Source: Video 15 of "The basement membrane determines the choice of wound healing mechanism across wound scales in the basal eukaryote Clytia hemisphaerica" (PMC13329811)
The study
The authors wound the single layer of large, flat epithelial cells (about 50 µm across) on the top of the bell of living, transparent Clytia medusae. They make wounds of different types and sizes and film how cells respond, with and without drugs acting on actin or myosin.

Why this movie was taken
It is the low-magnification view of a large wound. Large wounds are made by gentle suction with a Pasteur pipette, which tears the sheet; the edges pull apart under tension, exposing the basement membrane in the gap, with few damaged or dead cells. No drug treatment is mentioned for this movie. It is a single panel of transmitted-light (DIC) imaging in grey, with no fluorescent marker, so contrast shows edges and surface relief only. Images were captured every 11 s according to the caption; no clock or scale bar is visible in the first and last frames, and whether every captured image is included is not stated.

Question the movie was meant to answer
How do the wound edges, the gap and the surrounding cell sheet behave over time after a large wound?

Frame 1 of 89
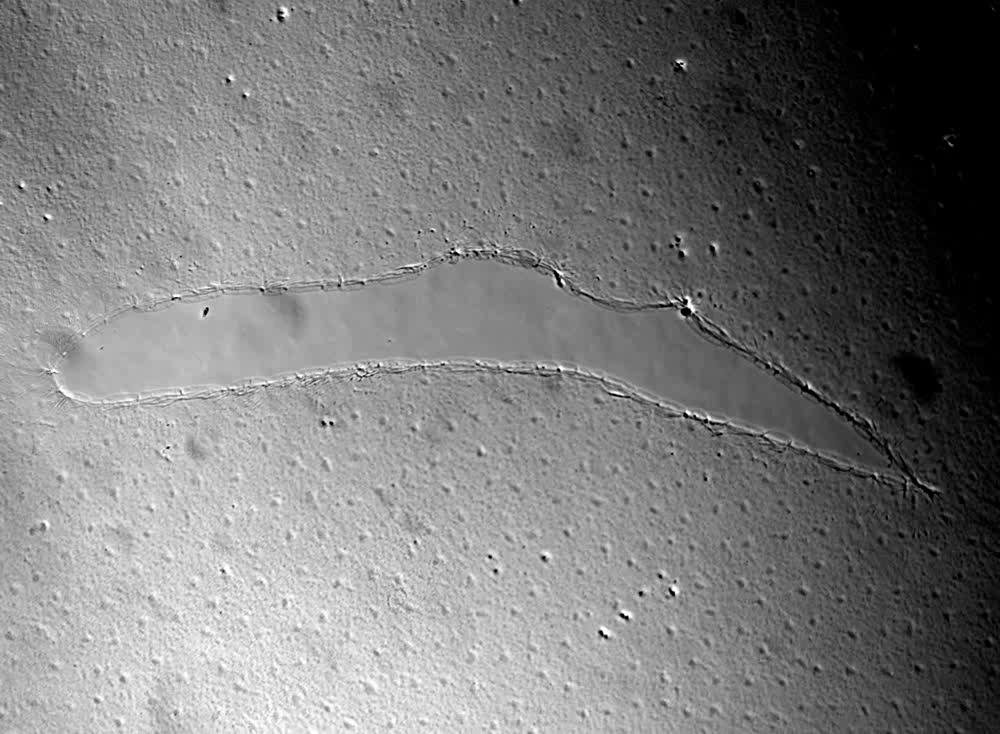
The exumbrella epithelium of the *Clytia* bell is a single sheet of broad, very flat cells sitting on a basement membrane, with the gelatinous mesoglea beneath. The sheet is normally continuous and under tension, so a tear pulls open. The many evenly scattered low bumps are probably nuclei bulging from the thin cells, roughly one per cell, and they can serve as landmarks for whether cells far from the wound move.

The sheet is now torn open along a gap many cells long, blunt at one end and tapering to a point at the other. The floor of the gap is smooth and has no bumps, as expected of bare basement membrane, and little debris lies on it, consistent with few dead cells. Both margins are thick and multi-lined with small knots, so the marginal cells are probably bunched or folded back after recoil. A thin smooth border already lies ahead of the knots along much of one margin, so lamellipodia may be out from the start. Fine creases radiate into the sheet at the blunt end, suggesting local strain or gathering there.

In earlier *Clytia* work, wounds over intact basement membrane mostly closed by lamellipodial crawling, with actomyosin contraction only after the fronts met; where the membrane was damaged, an edge cable closed the gap instead [PMC5735930]. The movie can test how the margin advances and whether the cells behind follow. One frame shows neither movement nor actin, so the mechanism remains open.

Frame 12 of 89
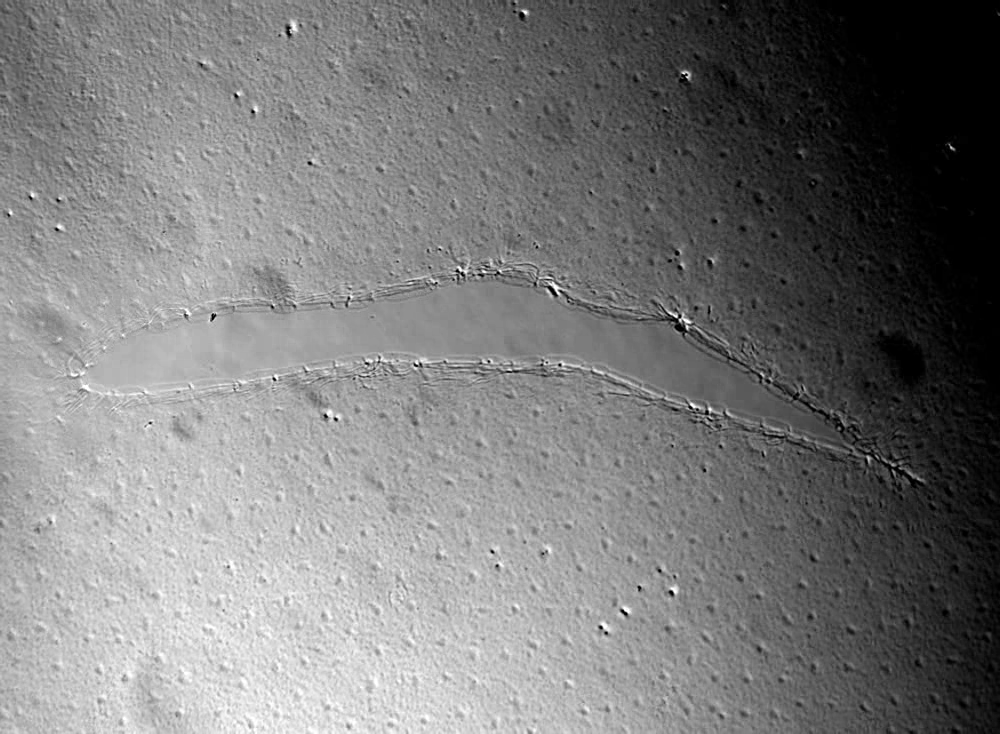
The wound is already closing: both margins advance over the bare basement membrane, and the gap has lost roughly a quarter of its width (about two minutes, if every capture is included). The ends close too. The blunt end moves inward and sharpens, and at the tapered end the margins meet into a longer creased seam, so zipping from the corner adds to the side-to-side advance.

Cells well behind the edges travel with them. Surface landmarks far from the wound on the two sides draw together by nearly as much as the gap narrows, which drift of the whole animal cannot explain. The sheet is therefore being drawn in broadly, not just extended by its front row.

The thin, gently scalloped border ahead of the knots has widened along one margin and now shows in places along the other, probably lamellipodia gripping the matrix. Creases multiply behind the margins and fan out at the ends, consistent with local gathering or pulling. A contractile edge cable could contribute, but unlabelled actin leaves that unresolved.

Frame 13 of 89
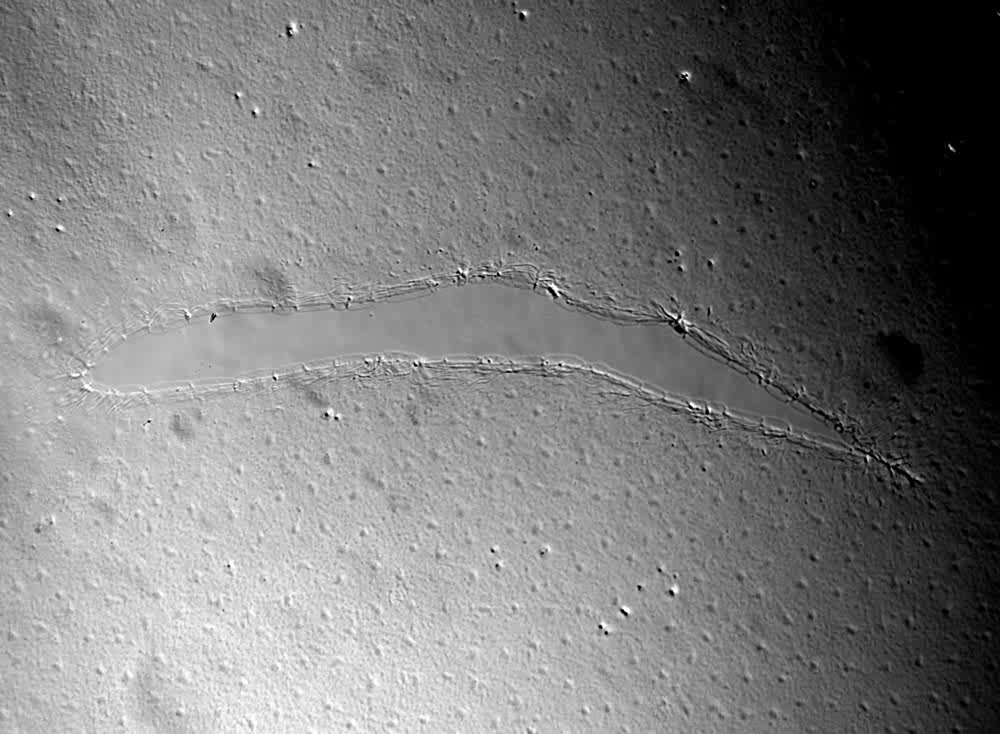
The wound keeps closing at its earlier pace over this single step, about 11 s if no captures are skipped. Knots on the two margins move toward each other by about 3% of the gap width, and landmarks in the sheet behind them converge by a similar small amount, so the sheet still travels with its edges. The advance is too small to notice without careful comparison, but it is not a pause.

The same knots persist along each edge in the same order, so the margin holds together over this interval, with no new tearing or recoil. The thin border ahead of the knots also persists, which fits steady protrusion better than brief flickering extensions, though one step is weak evidence. At the blunt end, the two corner knots move slightly into the gap along its length, with the creases still fanning behind them, consistent with continued gathering there. Nothing here separates crawling from contraction of an edge cable.

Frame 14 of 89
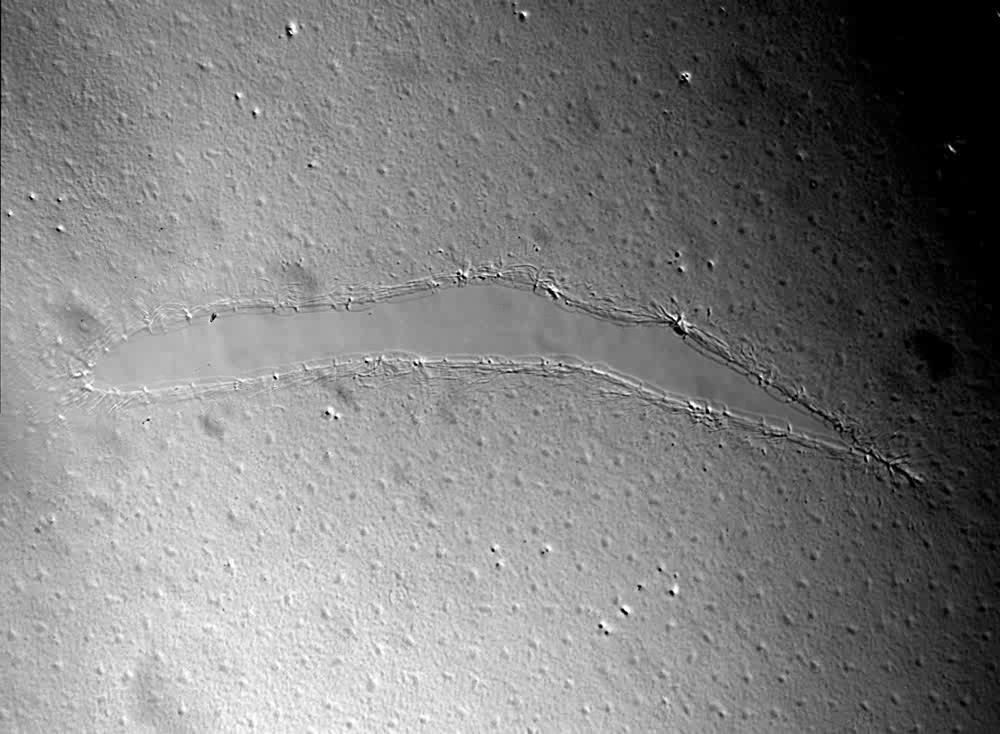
The wound goes on narrowing at the same slow, steady rate (about 11 s if no captures are skipped). Margin knots on opposite sides draw together by roughly 2–3% of the gap width, and the bumps in the surrounding sheet converge by a similar amount, so edge and sheet still move as one. The knots stay in the same order, and the sheet is neither tearing nor recoiling.

At the blunt end, the corner knots edge into the gap along its length for a second step, while nearby knots on the long margins move almost straight across. The creases still fan behind them. This fits continued gathering of the corner, by crawling, by cable tension or by both.

Several dark blurs jump together while the tissue stays still, so they are probably dirt in the optics revealed by realignment of the image, not moving cells. Sheet movement should therefore be judged between tissue landmarks.

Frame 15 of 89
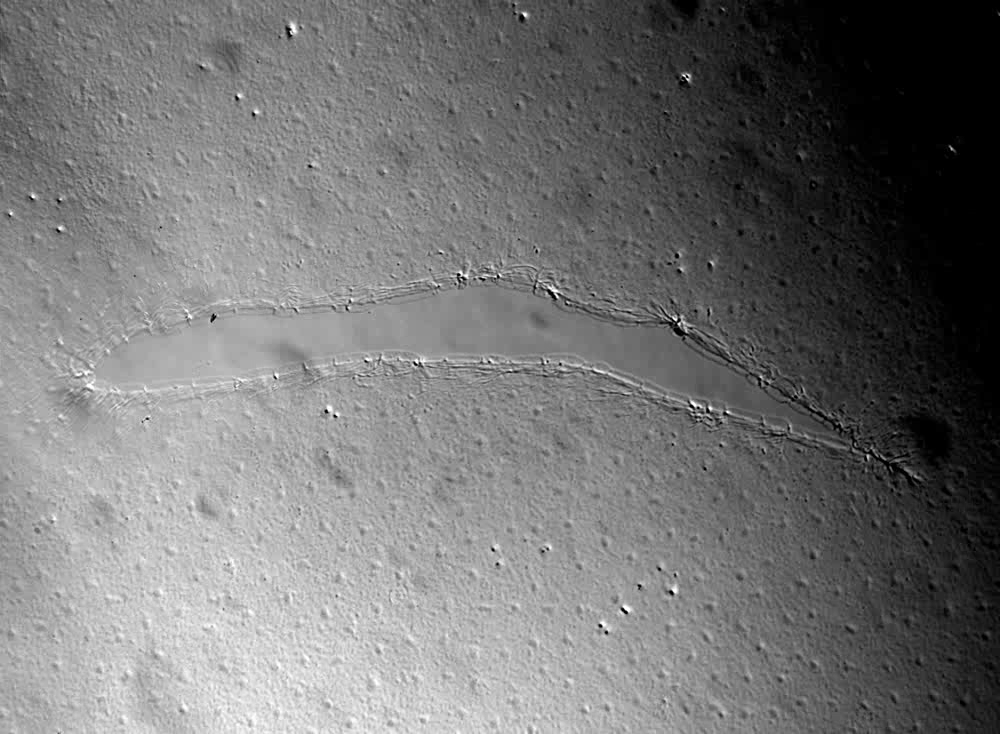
The wound closes from its blunt corner and its sides at once, each by a small amount, as expected for a step of about 11 s at the earlier pace. The knots at the blunt tip again move into the gap along its length, a third step in the same direction, so corner advance is steady, not flicker. Farther along, the long margins draw together by about 2% of the gap width, and landmarks in the sheet converge with them.

Creases behind the blunt end and along the neighbouring margin look clearer, and those at the tapered end also stand out more. Cells there may be gathering or being pulled toward the corners, but sharper focus could account for part of this. Crawling or edge contraction could each produce it.

The bare basement membrane shows no new cells. The dark patches now over it are the optical blurs, which have jumped together again.

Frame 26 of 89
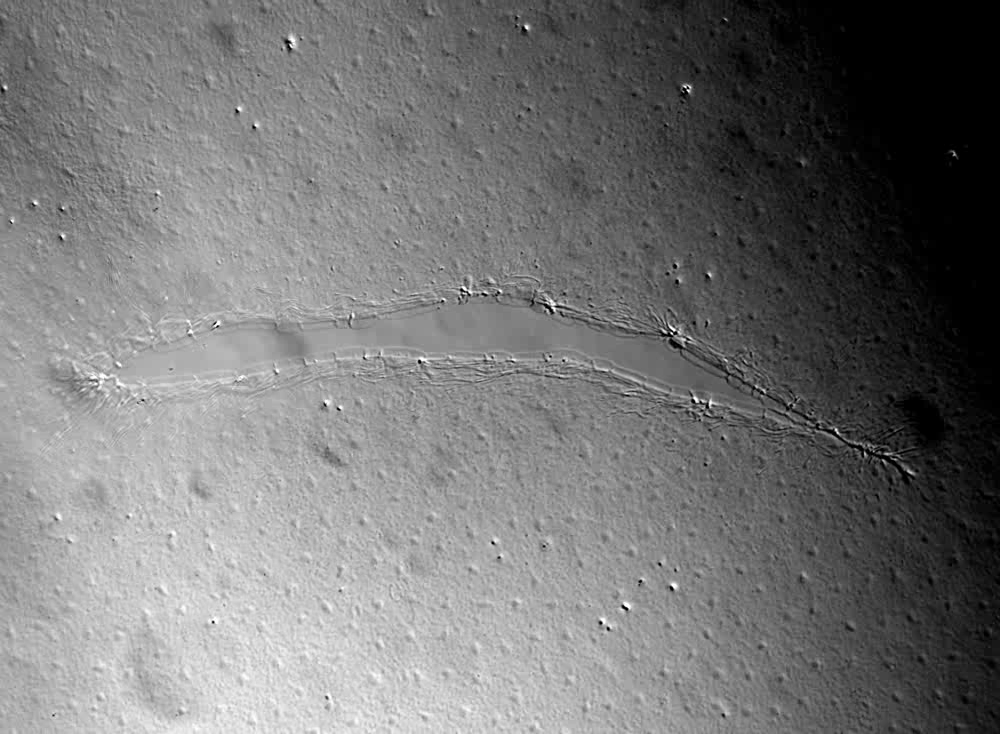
The wound keeps closing steadily, and near the middle the gap loses about a third of its remaining width, leaving roughly half the original (about two and a half minutes, if no captures are skipped). The sheet still comes along behind: landmarks far from the wound on opposite sides converge by almost as much as the gap narrows. Spacing parallel to the wound scarcely changes, so the sheet is drawn mainly across the gap, not shrunk evenly. Bending of the bell could contribute.

The corner advance continues strongly. The blunt tip moves well into the gap while nearby sheet landmarks barely shift lengthwise, and knots from both margins pile into a dense cluster with longer creases fanning behind. At the tapered end, more of the margins meet, lengthening a seam that is crossed by short pleats. Cells are therefore probably gathered as the corners zip shut.

The thin border still leads much of the margin, consistent with lamellipodial crawling that pulls connected cells forward. Contraction along the new seam or an edge cable could also draw in the corners.

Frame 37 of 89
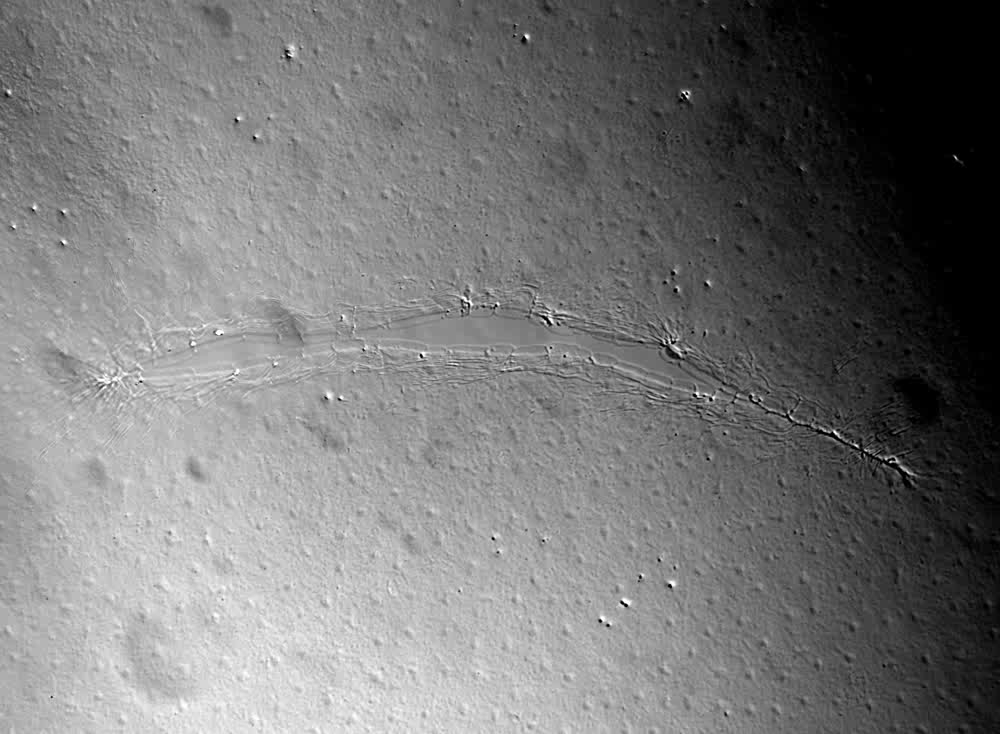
The wound is nearing closure because its front now advances faster than the cells behind it. Near the middle the gap loses roughly two-fifths of its width (about two minutes, if no captures are skipped), but distant landmarks on opposite sides converge by only about 60% of that. The knots move with the sheet, while the thin scalloped border spreads further beyond them onto the basement membrane. This differs from earlier intervals, when the sheet nearly kept pace, and suggests that lamellipodial spreading now covers more of the gap. The cells may be resisting further stretch, though DIC cannot show force.

Zipping continues at both ends. The margins meet along a longer seam at the tapered end, with creases running away from it on both sides, and the blunt tip moves further in, its knots drawn into a tighter cluster. A large knot near the tapered end advances ahead of its neighbouring sheet landmarks with creases radiating behind it, consistent with local traction or edge tension gathering the sheet. A contractile cable remains possible, but the broad front ahead of the knots favours crawling along the sides.

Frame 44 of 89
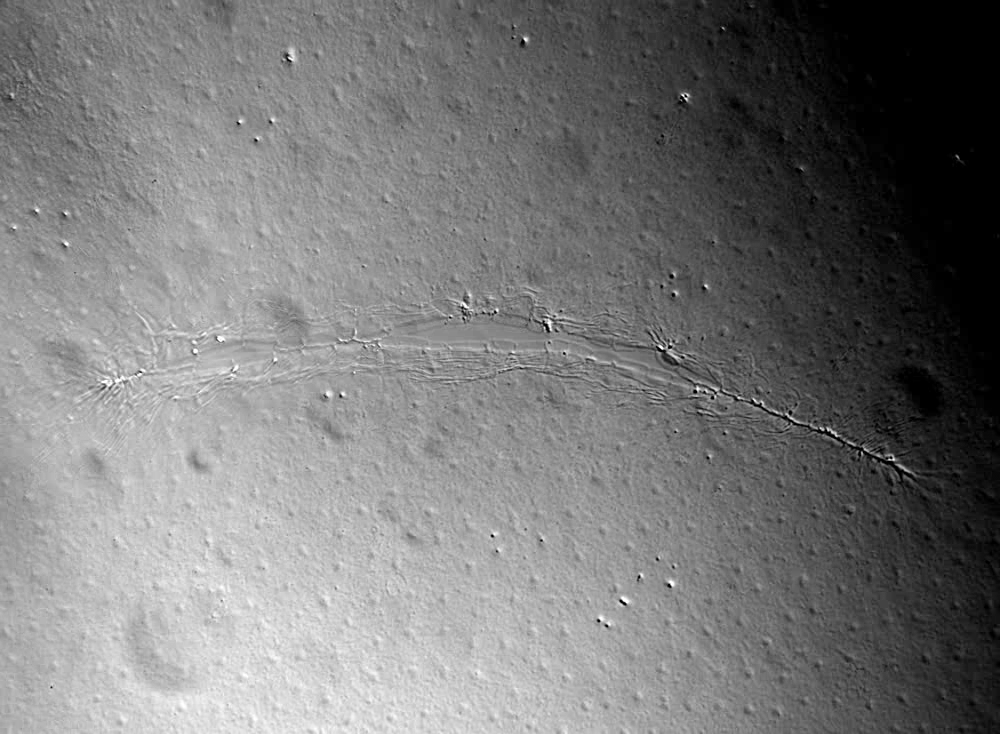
The wound is changing from two advancing margins to margins that meet. Toward the blunt end, away from either corner, the thin fronts from opposite sides touch early in this interval, and within about a minute they form a fine knotted line where basement membrane was still exposed. This leaves a shallow pocket near the blunt end and a longer slit through the middle. Lamellipodia from facing cells have probably made contact, though DIC cannot show whether they have formed junctions or merely overlap.

In the middle slit, the gap loses about two-fifths of its remaining width (a little over a minute, if no captures are skipped). Distant landmarks converge by only about a third of that amount and nearer ones by about two-thirds, so the far sheet is stopping while front spreading and stretch close to the edge supply the rest.

The tapered-end seam lengthens and straightens, and the blunt-end knots draw out into a short line, as expected of continued zipping. Creases persist behind both ends, though the pleats at the tapered tip are fewer. An edge cable could still assist at the corners, but contact ahead of the knots strengthens the case for crawling.

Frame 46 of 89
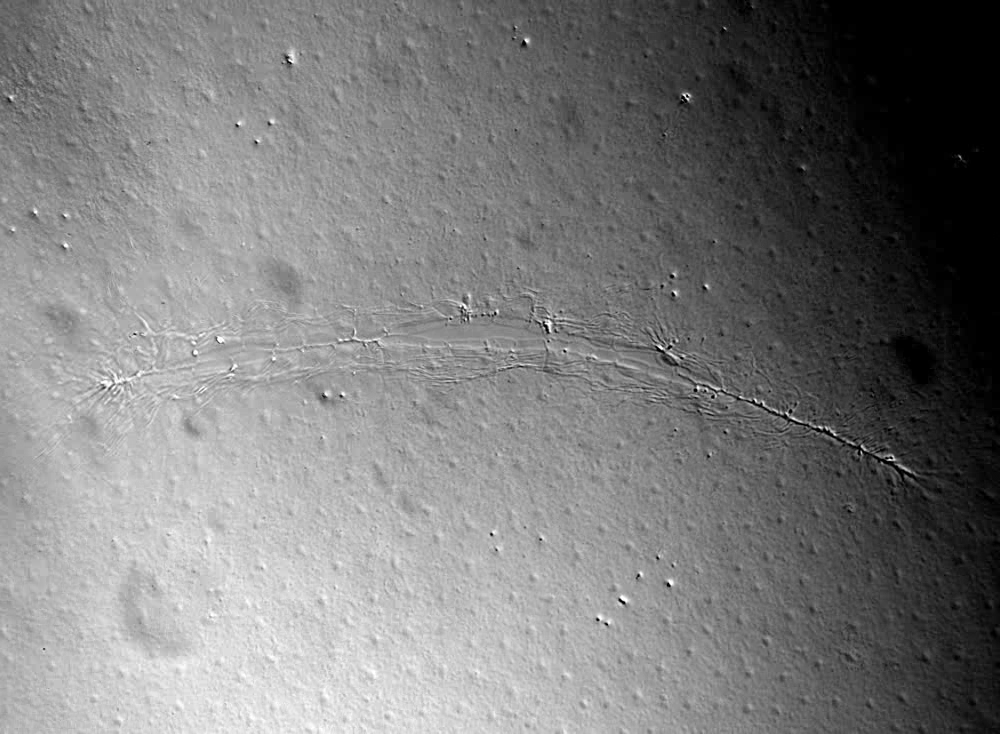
The facing cell fronts keep joining, extending the new contacts (about 22 s if no captures are skipped). At the blunt end, the fine seam lengthens from the knotted corner into the shallow pocket, while the contact line on the pocket's far side persists. The remaining pocket therefore shortens, mainly from the corner. The contact has lasted since it was first noted, so it is unlikely to be a fleeting touch, though adhesion still cannot be distinguished from overlap.

The middle slit narrows only slightly, and its end beside the large knot near the tapered seam also appears tighter. Landmarks on either side of the wound still converge a little, by about as much as the slit narrows, so over this short step sheet movement could account for the slit, while the pocket closes by its fronts joining along its length. The creases behind the blunt corner remain, so the gathered cells have not visibly relaxed. Corner zipping could still include a contractile pull.

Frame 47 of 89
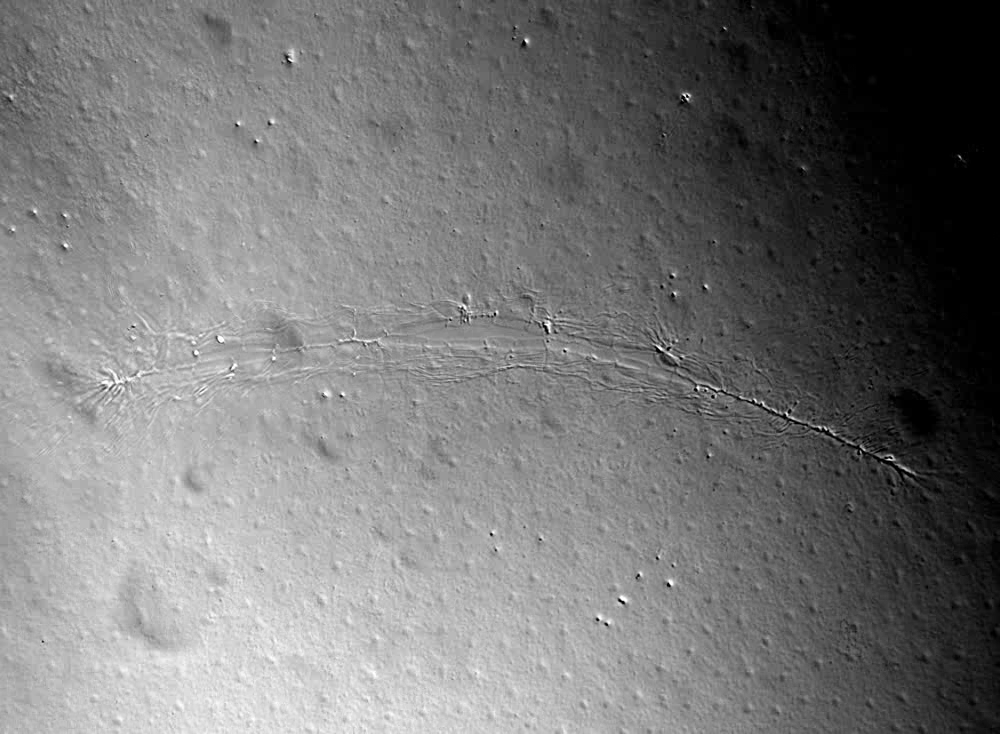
The wound shows little resolvable change over this single step (about 11 s if no captures are skipped), as expected now that the remaining closure is slow relative to the frame interval. The facing cell fronts stay joined. The contact line beyond the pocket and the fine seam running in from the blunt corner both persist, with the same knots along them, so the sheet neither reopens nor recoils while still under whatever tension its creases reflect. This adds slightly to the case for stable attachment, though overlapping lamellipodia held down on the matrix would look the same.

The shallow pocket and the middle slit remain, and any narrowing of either is too small to separate from flicker. Landmarks in the surrounding sheet hold their positions, and the creases still fan behind the blunt corner, so the gathered cells show no relaxation yet. The dark patch now lying across the pocket is one of the optical blurs that jumped again, not cells filling it.

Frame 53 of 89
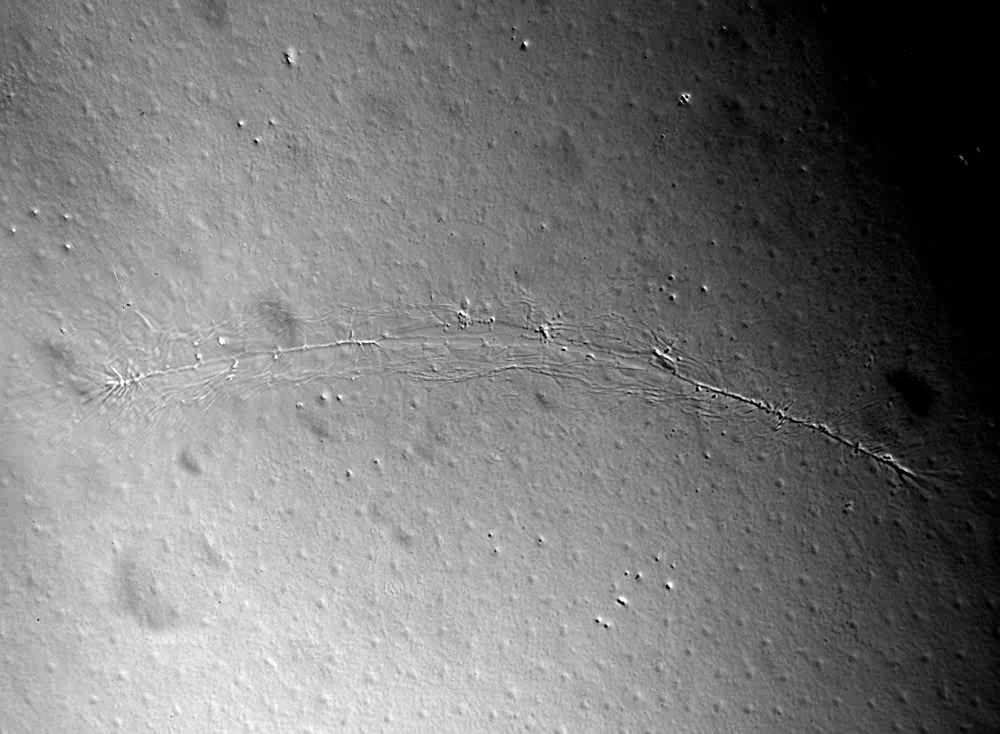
The facing cell fronts have closed the shallow pocket near the blunt end, joining two separate contacts into one seam (about a minute, if no captures are skipped). The corner seam extended into the pocket over the first few frames and met the contact line beyond it. The joined line then stayed closed and appears straighter, with knots persisting along it. At the other end, the tapered seam now reaches the large knot, so the middle slit is the main opening left.

Landmarks on either side of the wound show almost no convergence. Pocket closure therefore came mainly from local front movement, probably lamellipodia spreading over the last basement membrane until they met. The sheet that earlier followed the margins has largely stopped moving inward, as in earlier *Clytia* work, where collective migration ceased once lamellipodia met [PMC5735930].

Short pleats now cross the tapered seam partway along, and small barbs appear on the seam where the fronts first touched. Both suggest contraction along newly joined edges, like the myosin-dependent contraction that follows zippering in *Clytia* [PMC5735930], though DIC does not show actin or myosin. Creases still fan behind the blunt corner, so joining the edges has not yet relaxed the gathered cells.

